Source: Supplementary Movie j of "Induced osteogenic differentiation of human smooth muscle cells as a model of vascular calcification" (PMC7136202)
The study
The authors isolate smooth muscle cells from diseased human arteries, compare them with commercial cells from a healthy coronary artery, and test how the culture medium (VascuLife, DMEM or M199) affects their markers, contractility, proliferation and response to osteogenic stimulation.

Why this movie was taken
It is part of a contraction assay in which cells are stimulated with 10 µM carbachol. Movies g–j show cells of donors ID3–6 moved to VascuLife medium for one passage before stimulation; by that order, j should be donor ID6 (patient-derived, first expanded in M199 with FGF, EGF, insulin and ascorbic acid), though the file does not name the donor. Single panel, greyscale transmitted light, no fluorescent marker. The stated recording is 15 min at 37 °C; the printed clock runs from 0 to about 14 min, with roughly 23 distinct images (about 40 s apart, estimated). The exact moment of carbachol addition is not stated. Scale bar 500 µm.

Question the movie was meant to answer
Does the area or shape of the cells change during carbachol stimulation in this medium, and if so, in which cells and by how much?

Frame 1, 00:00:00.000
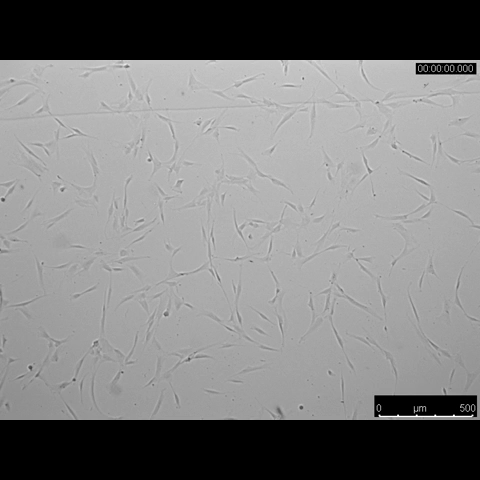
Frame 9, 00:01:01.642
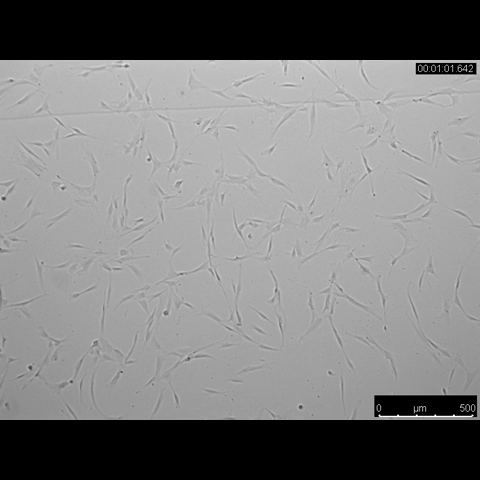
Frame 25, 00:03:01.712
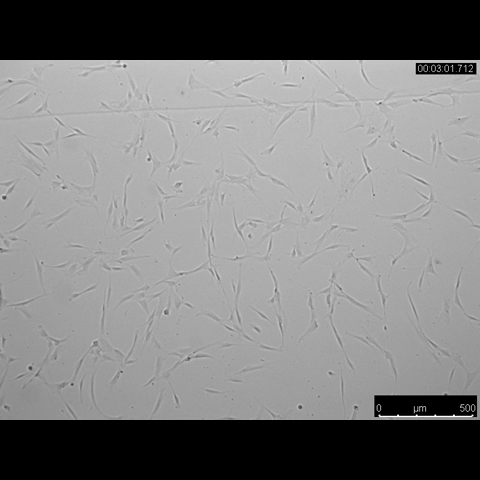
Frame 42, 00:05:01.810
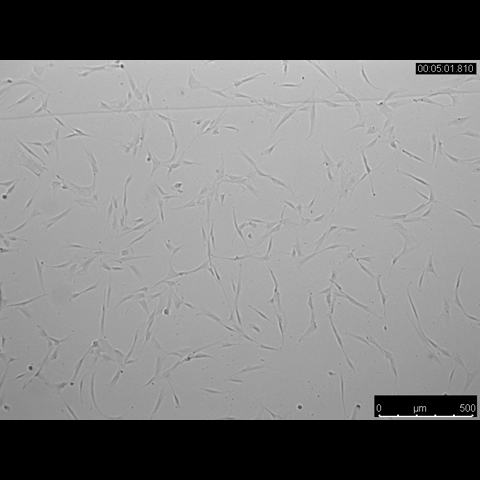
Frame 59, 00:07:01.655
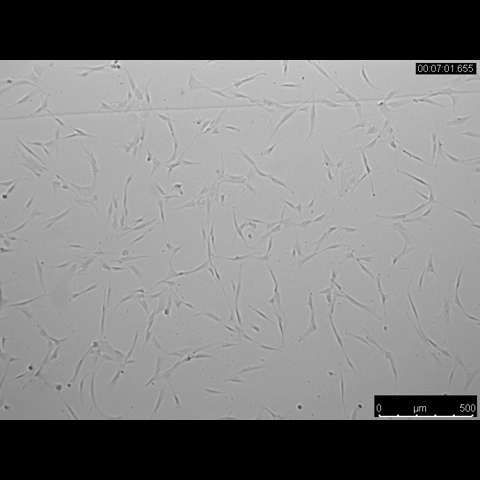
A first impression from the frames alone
Cells on both sides of a lost contact shorten in the same interval, suggesting tension carried between cells. Notes from the frames: between 1 and 2 min the pale cell's upper end drew back about 40-50 µm, while its partner's dense body went from about 90 to 65 µm by 3 min and crept further by 5 min. At 12-13 min a long lower-left spindle recoiled as a cell in the cluster it touched condensed. Two-sided recoil would be expected if the contact was loaded from both ends. Inference: chains may balance force internally, so outlines can look stable while the cells pull hard. This could hide contraction in an area-based assay.

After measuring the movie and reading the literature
Touching muscle cells sometimes snap back together
In sparse cultures of human artery muscle cells, 3 of 16 sudden shortening sites in two movies involved two touching cells drawing apart within the same one-minute gap; this would fit a snapped tense link, but force and cause were not tested.

Smooth muscle cells pull on what they hold. If two cells share a tense link and it fails, both ends should spring back. The first reader thought this happened twice in movie j.

The tests that would prove it are missing: timing within seconds, cutting of links, an unstimulated control and a blind count. The nearest available test went against a general rule. Of nine sudden-shortening loci in movie j, two are two-sided; of seven in movie i, one is. At the other loci in j, five of six measured neighbours or apparent partners stayed quiet and one was doubtful.

The two events themselves are real. The movie has 15 images, one per minute. Between 1 and 2 min a pale cell's tip and its partner's lower edge each retreat about 20 um along fixed axes, and by 14 min 54-59 um. Between 12 and 13 min a long spindle collapses into a ball over about 130-150 um, and the broad cell it touched folds the other way by about 50 um, both by eye. Measured neighbours stay quiet and drift is negligible. The pale cell changed as much in the next minute as in the event minute, and a distant cell shortened in the same minute as the second event. A time shuffle gives p = 0.009, but the pairs were known in advance.

Movie i has one similar parting, at 10 to 11 min, with a gap that widens afterwards. Its support is weaker: the upper spindle changed almost as much in two other intervals, the lower body likewise, and the owner of the middle dark body is unclear. Galleries from a, f and h showed none; movie e was too low in contrast, and four movies were not opened.

For these three events, release of a tense contact is the likeliest cause, about 65%. That both cells were actively pulling does not follow, because a passively stretched partner also recoils. Repulsion, a shared signal and coincidence remain possible, and nothing ties the events to carbachol. Whether balanced chains hide contraction was not tested.

The passages read treat contraction as single-cell area change. Figure 3b for ID5 appears, by eye, to outline one cell of the movie i pair as contracting; the ID6 panel shows neither event in movie j. Paired recoil from a tense contact is known in hemocytes, and contact tension in neural crest. What is left is a new instance and a caution for area assays, which imaging every 1-2 s with an untreated control could test.

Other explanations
1) One cell contracts or rounds first and tears the contact while the other recoils passively: a sub-case of the 65%, not separable from pull by both at 1 min sampling.
2) Contact inhibition of locomotion (active repulsion), about 12%. For: in movie i the contact looked different at 0 min and continuous by 5 min, so it may be recent. Against in A and B: contact visible from the first image, no collision seen.
3) Shared signal, such as calcium through gap junctions, about 10%. For: calcium waves run along lined-up smooth muscle cells (PMC4978975, listing only). Against: measured neighbours stay quiet, though whether they were coupled is unknown.
4) Coincidence of independent events, about 8%. For: a distant cell shortened in the same minute as B; 7 of 9 loci are one-sided or isolated. Against: p = 0.009 in j (descriptive), 0.07 in i.
5) Artefact of drift, focus or splice, under 2%: drift at most 0.3 px after the second image, measured neighbours unchanged.
6) Remaining about 3%: other causes. Damage, dying cells or failing adhesion could also be the trigger under the main explanation; no unstimulated control exists to exclude it.

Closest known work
Nearest opened: PMC4398973 (passages read). Colliding Drosophila hemocytes retract simultaneously on separation; laser cutting shows raised tension and a fast then slow phase; it links this to sudden recoil in chick heart fibroblasts (Abercrombie and Heaysman 1953). Same: paired retraction and a fast step then slower movement. Differs: 1 s imaging, migrating cells, tension tested by ablation. Left as new: only that a similar-looking two-sided loss occurs in 3 of 16 sudden-shortening loci in two carbachol movies of human arterial smooth muscle cells, and that one may have been counted as single-cell contraction.
PMC5988567 (passages read): neural crest pairs build tension across the contact; cutting the junction separates them. Differs: measured forces, collision-driven.
PMC3064395 (Maruthamuthu 2011): not in the open collection; known from memory, with a Maruthamuthu 2011 citation in PMC5988567.
PMC7979631 (traction of human aortic smooth muscle cells) and PMC4978975 (calcium waves): listings only, not opened.

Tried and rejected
General rule that both cells shorten when a contact is lost: rejected, 2 of 9 loci in j and 1 of 7 in i. Automatic tip tracking in event B failed on the sheet and was noisy on the spindle; B rests on zoomed images and local change. The first shuffle printed 0.0 through a boolean-sum bug and was rerun. Raw detections are largely debris and first-interval settling, so loci were chosen by hand and pale-cell events may be missed. Two movie i retractions at 12-14 min, near (202,343) and (229,367), looked like a second pair but do not touch each other, and the adjoining cells stayed at background. Not run: blind scoring, movies b, c, d and g, and numerical matching of Figure 3 to frames; the call budget is used up.

